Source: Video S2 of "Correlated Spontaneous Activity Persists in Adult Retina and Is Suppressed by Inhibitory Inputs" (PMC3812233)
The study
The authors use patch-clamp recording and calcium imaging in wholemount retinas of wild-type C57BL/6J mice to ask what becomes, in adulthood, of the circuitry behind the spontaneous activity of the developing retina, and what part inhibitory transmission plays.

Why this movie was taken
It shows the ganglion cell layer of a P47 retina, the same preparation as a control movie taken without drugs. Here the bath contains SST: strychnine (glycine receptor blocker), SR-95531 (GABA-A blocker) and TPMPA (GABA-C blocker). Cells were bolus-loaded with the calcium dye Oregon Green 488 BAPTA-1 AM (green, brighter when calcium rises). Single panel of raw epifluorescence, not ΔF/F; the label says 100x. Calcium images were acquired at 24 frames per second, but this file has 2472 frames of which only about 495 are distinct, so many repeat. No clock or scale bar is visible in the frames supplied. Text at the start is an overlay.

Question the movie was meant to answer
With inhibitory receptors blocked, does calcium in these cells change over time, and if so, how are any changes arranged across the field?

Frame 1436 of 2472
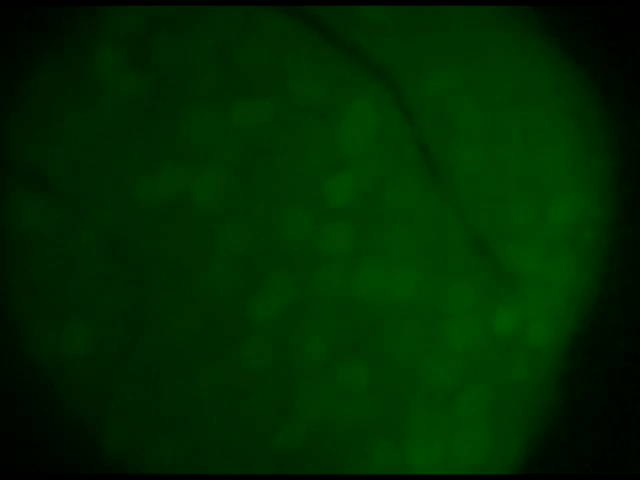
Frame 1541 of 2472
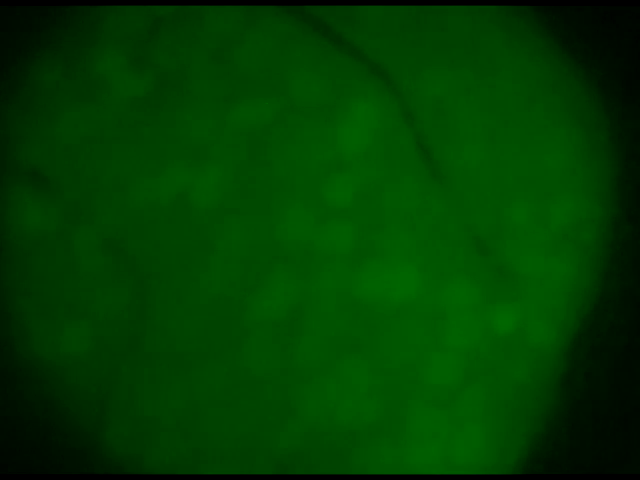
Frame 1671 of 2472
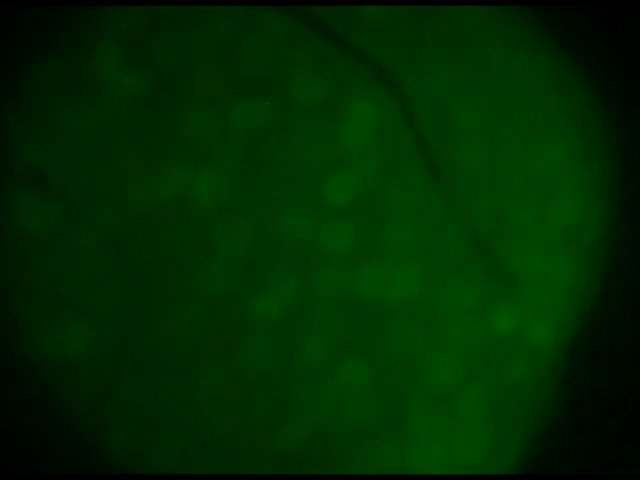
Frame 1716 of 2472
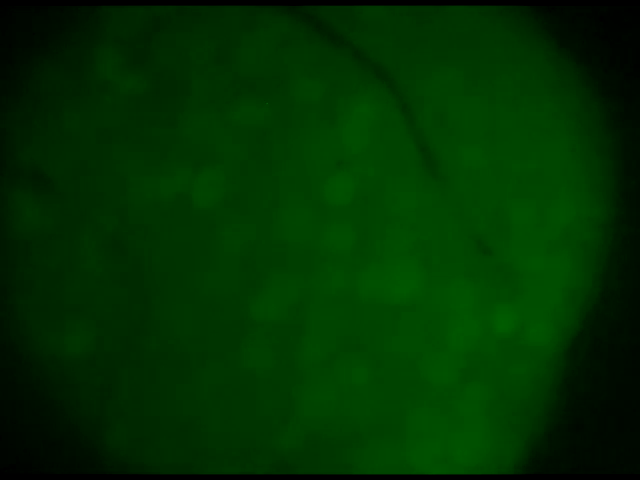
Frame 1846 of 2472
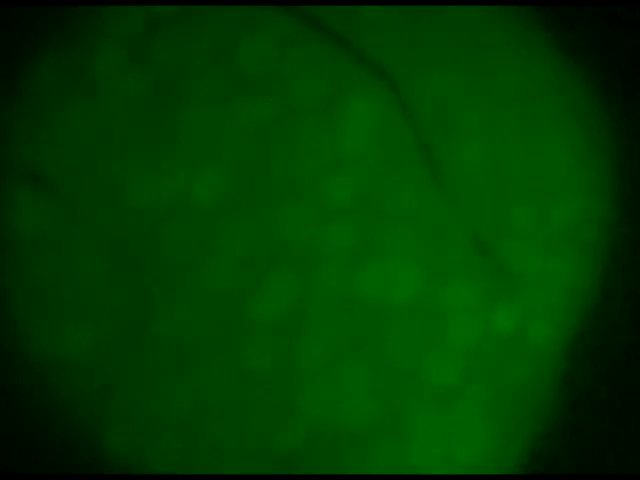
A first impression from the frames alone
Some events raise the haze while adding little lasting signal to somata. According to the notes, haze rises by about 20% near 1441, up to about 17-20% near 1915 and about 13-27% near 2446, while somatic contrast is diluted and then returns without clear further gain. Large events do leave somata prominent. Inference: presynaptic terminals, dendrites or Müller glia may be active without enough ganglion-cell spiking to load cell bodies, so network activity could occur below the output threshold. Haze depth is not resolved, and small somatic signals may be lost in blur.

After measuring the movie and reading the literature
Weak retinal waves mark cell bodies only faintly
In one adult mouse retina with inhibition blocked, four weak bursts lit up the blurred tissue more than the cell bodies; two isolated ones still added a small signal to the cell bodies, while two that closely followed a large wave added none that could be detected.

What cannot be settled comes first: this movie shows calcium without depth and without spikes, so it cannot say whether a weak event stayed below the output threshold of ganglion cells. It is one movie of one retina with four weak events.

The reader noticed weak waves that brighten the background but hardly mark cell bodies. The haze rises are real in 4 of 4 weak events, 7-24% against 43-64% for large waves, and absent in the untreated movie. Cell bodies look like dark holes as the haze rises, but large waves begin with the same dip, so that part is not special to weak events.

Cell bodies gain signal slowly and lose it over seconds. A linear leaky sum of the haze explains 95% of their contrast, and a threshold adds nothing. On this baseline a small gain is easily missed. For the two isolated weak events, gain estimated from their own transient was 0.71-1.28 of the background gain. Copies of the same transient inserted at quiet times read at most 0.36 when the soma was given no response, and 0.44-1.21 when given a full one. Among 37 responsive somata, 27 and 25 gained, between the no-response copies (14-21) and the full-response copies (30-35). So 2 of 2 isolated events reached somata at group level.

Several results go the other way. With each cell's local haze as drive, only 18 and 16 of 37 somata gained, which is chance. Plotted on peak haze alone, soma gain is near zero below 30%. A two-gain model puts weak events at 0.35-0.59 and fits better than one gain. A modest deficit in weak events therefore remains possible.

The other two weak events, 1915 and 2446, gave no detectable soma gain (12 and 15 of 37 somata). Both followed a large wave within about 70 frames. Copies inserted at that delay are recovered less reliably, with one full-response copy reading below zero in some forms; one event is partial and one is cut short. A brief unresponsive state of somata is allowed, not shown.

The source paper plots small bumps between waves (Fig. 3C) and says single events may not become waves. It shows compound currents surviving TTX but, in what I read, never separates soma from haze. Wave initiation in bipolar terminals, known in zebrafish larvae, fits a fast plexiform signal, which remains an inference.

Verdict: haze events confirmed in 4 of 4; absent soma gain in 2 of 4; an output threshold cannot be judged, and is not needed for the isolated events.

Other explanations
1. Events below an output threshold (the reader). For: 2 of the reader's 3 named events give no soma gain; threshold-like curve on peak haze. Against: soma gain above zero at group level in 2 of 2 isolated weak events, no benefit from a hinge term. About 15%.
2. Somata or output less responsive just after a large wave. For: both no-gain events follow a large wave within about 70 frames. Template gain for 1915 is -0.63 to -1.21 (SE 0.5-1.1) and for 2446 -0.04 to -0.53. Full-response copies after large waves read 0.32-1.11 in the template with the direct term. Against: n=2; in the other forms full-response copies fall as low as -0.07 and -0.42 (frame 664), so the test is weak there; 1915 covers part of the field; 2446 is cut off by the end. About 25%.
3. Light scattered from active tissue elsewhere. For: widefield; 1915 strongest at an edge. Against: 1441 and 1716 rise over the whole field. Contributor for 1915 only.
4. Müller glia. For: they respond to waves at P9. Against: the response declines with age and lasts 3-5 s. About 5%; not tested here.
5. Drift, bleaching, repeated frames: not supported. Focus: no shift seen, not measured separately.

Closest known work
Nearest opened: PMC3812233 (source, opened): same preparation; small events visible in Fig. 3C, non-propagating events acknowledged. Left as new: separating soma from haze event by event, in one movie.
PMC5025778 (opened by passages): larval zebrafish waves start in bipolar axon terminals and pass to ganglion cells; supports a leading inner plexiform signal; different animal, age and no drugs.
PMC4566075 (opened by passages): P9-P11 mouse, two-photon; glutamate release continues under DNQX while ganglion-cell current falls, so release and output can be separated by drug; Müller response fades with age.
PMC4861735 (opened by passages): review; no subthreshold-event passage found.
PMC6338468 (abstract only): striatal neuropil calcium precedes somatic signal.
PMC3628007 (Firl et al. 2013, not in the open collection): a lead only.

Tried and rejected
Hinge drive: no better than linear. Power-law drive: better BIC, but with exponent below 1, the opposite of a threshold. Event-kernel fit: threshold-like on peak haze but ignores duration. Local-step fit with assumed decay: near-zero weak gains (0.042±0.037, 0.048±0.037), sensitive to the assumption; its last plot failed by a script error. Block-gain fit: includes background haze in each block, so replaced by transient-only fits with injected copies. Very small events (765, 800, 987, 1357): gains from -2.2 to 3.0, not informative. Less responsive somata: ratios unusable. Within event 930, cells below 25% local haze gained 0.10 and the rest about 0.4, but scatter confounds this.

